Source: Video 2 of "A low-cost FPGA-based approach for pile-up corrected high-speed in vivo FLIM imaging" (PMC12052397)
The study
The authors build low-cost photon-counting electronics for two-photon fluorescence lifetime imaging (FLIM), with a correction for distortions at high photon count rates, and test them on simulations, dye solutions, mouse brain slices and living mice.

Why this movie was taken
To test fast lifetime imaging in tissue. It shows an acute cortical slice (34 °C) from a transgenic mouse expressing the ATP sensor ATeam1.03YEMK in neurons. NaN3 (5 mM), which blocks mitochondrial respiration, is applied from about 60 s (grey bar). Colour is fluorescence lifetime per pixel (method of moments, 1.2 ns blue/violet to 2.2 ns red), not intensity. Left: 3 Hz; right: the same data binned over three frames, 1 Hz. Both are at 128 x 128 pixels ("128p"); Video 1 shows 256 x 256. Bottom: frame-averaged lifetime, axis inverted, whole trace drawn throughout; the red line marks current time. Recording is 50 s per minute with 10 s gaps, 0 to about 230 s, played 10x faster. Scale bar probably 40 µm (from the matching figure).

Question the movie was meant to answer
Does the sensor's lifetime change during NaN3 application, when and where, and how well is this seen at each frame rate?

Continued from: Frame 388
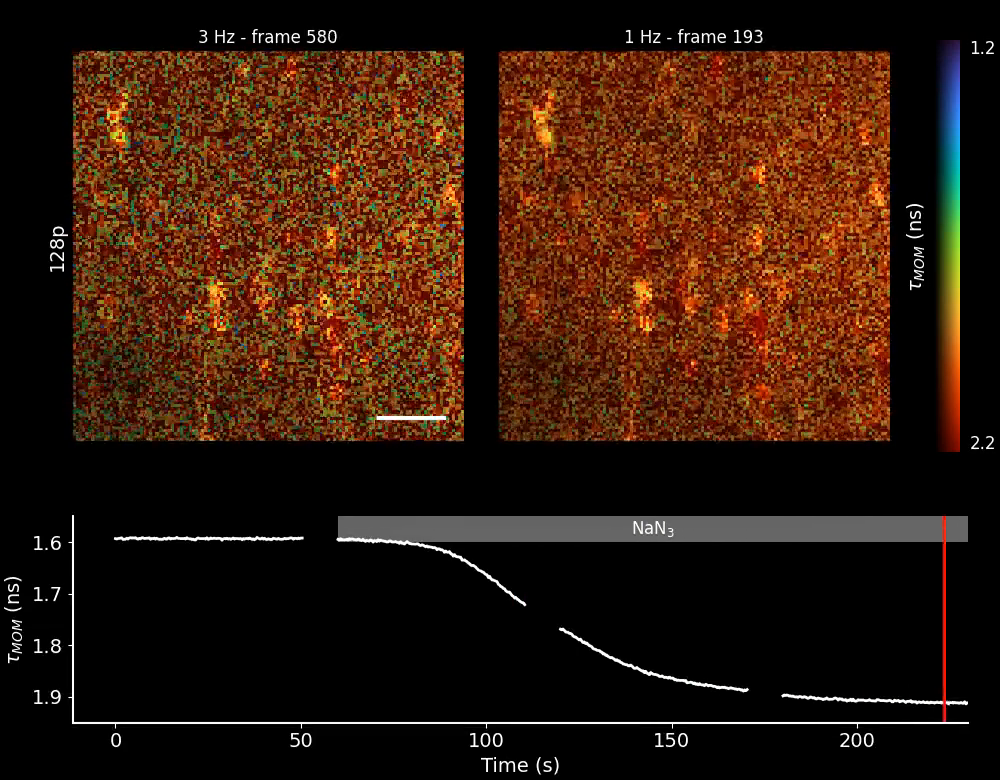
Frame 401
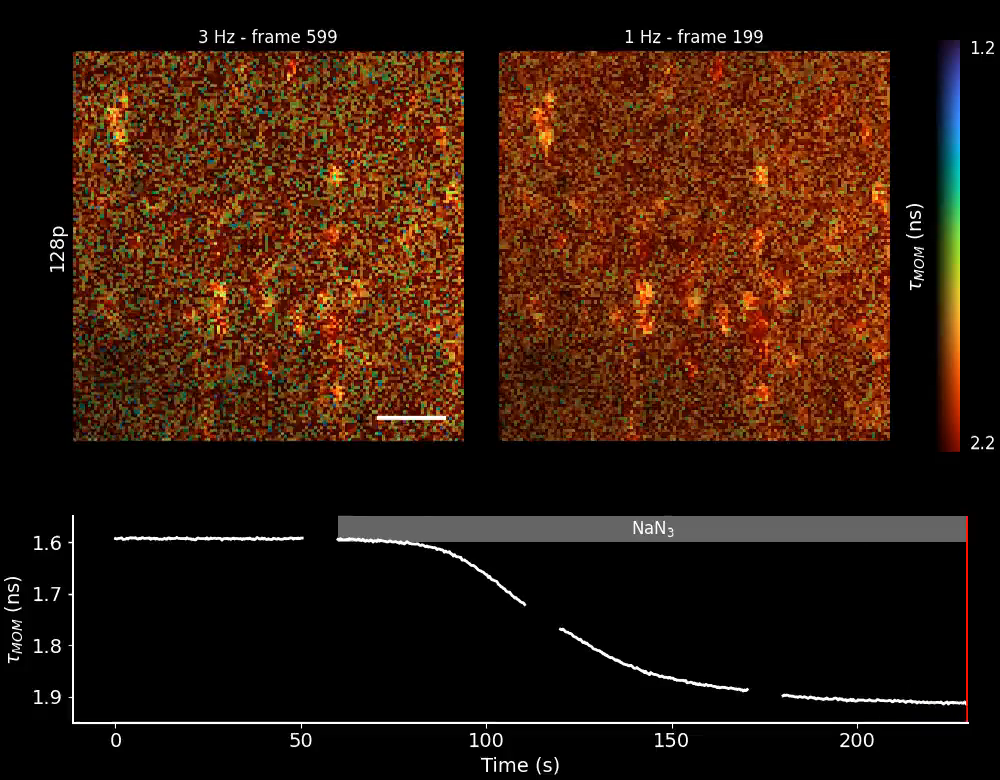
The neurons stay at their low-ATP plateau through the last 6 s: average lifetime holds near 1.91 ns, the presumed neuropil does not visibly shift, and the few late-depleting cell bodies still read slightly shorter-lived. Nothing here suggests recovery or a further fall, though so short a stretch at the sensor's low end could miss either.

Across the recording, azide lengthened the average lifetime by about 0.32 ns, after a lag of roughly 20 s and with half the change complete about 57 s after application began, inside a recording gap. That delayed, sigmoidal course probably combines drug arrival, buffering by phosphocreatine and glycolysis, and the sensor's nonlinear response, so it is not a direct ATP time course. The loss was broad and without a visible front, reaching 40% completion within about two seconds across most of the field, but individual cell bodies differed in timing and a few in final level. The long-lived bodies did respond, the more so the shorter their starting lifetime, all ending slightly above the neuropil. The 3 Hz average follows the time course well; 1 Hz binning makes local differences easier to read.

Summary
Cortical neurons balance ATP made mainly by mitochondria against consumption, much of it ion pumping. ATeam1.03YEMK reports that balance: losing bound ATP weakens FRET and lengthens donor lifetime. The neurons held ATP steady through baseline, averaging 1.59 ns, and for roughly 20 s after azide began at about 60 s, probably because drug arrival, phosphocreatine and glycolysis delayed the loss. Their average lifetime reached 1.61 ns by 85 s, then lengthened fastest, about 0.005 ns per second, between about 95 and 130 s. Half the change was complete near 117 s, inside a recording gap. It then slowed to a plateau near 1.91 ns by 200–230 s, without visible recovery. Donor brightness in the presumed neuropil rose by up to about a fifth alongside, as FRET loss predicts. The neuropil changed broadly and without a visible front; cell bodies differed more, some early, some late, and most converged by the end. Glycolysis therefore did not maintain ATP, but the plateau cannot show whether ATP was exhausted or merely low.

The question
The movie answers this partly. The lifetime clearly lengthens during azide: it is flat through 3 Hz frame 150, departing by frame 225, steep by frames 276–315 and near plateau by frame 505. The change covers nearly the whole field almost synchronously, with uneven timing among cell bodies (frames 225–356) and small differences persisting at frame 599. The 3 Hz average tracks the time course smoothly, but its single pixels are noisy; 1 Hz shows local differences better and loses little of so slow a response. Local lifetimes quoted here come from the 256 × 256 version of the same recording, because colours in the 128 × 128 version exaggerate departures from the trace. The movie does not test a fast event that would need 3 Hz, and without vehicle, washout or ATP calibration, it cannot establish reversibility or absolute ATP.

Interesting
Cell bodies deplete out of step. Of 36 measured, 16 led the neuropil at 102 s, while one neighbour was still near 1.59 ns at 125 s, when the neuropil read 1.77. Almost all converged, but four sites, including an adjoining pair, finished 0.02–0.05 ns shorter. The timing differences are certain; their cause is not. Cell-type markers, glycolytic block and per-cell calibration would test demand, reserves and glycolysis.

About twenty bodies, mostly cell-sized, are long-lived before azide, at 1.75–1.95 ns. All but the core of the largest lengthen clearly, by 0.10–0.18 ns against 0.31 for neuropil, and end near 1.94. They may be ATP-poor, injured neurons that still had some ATP to lose, or may mix working sensor with altered sensor or autofluorescence. Dead-cell dye, sensor-free slices and an ATP-insensitive sensor would separate these.

The tissue moves about 6 µm by 139 s, mostly after 115 s, and landmarks spread by up to 1.7% along one axis and 0.7% along the other while lifetime flattens. Uniform drift cannot stretch the field, so swelling after pump failure is plausible. In oxygen- and glucose-deprived cortical slices, tissue moves and expands after anoxic depolarization, but on a slower scale of minutes (PMC6305551). Confidence is moderate, since vertical movement could mimic stretch. Registered image volumes, vehicle controls and a field-potential recording would test this.

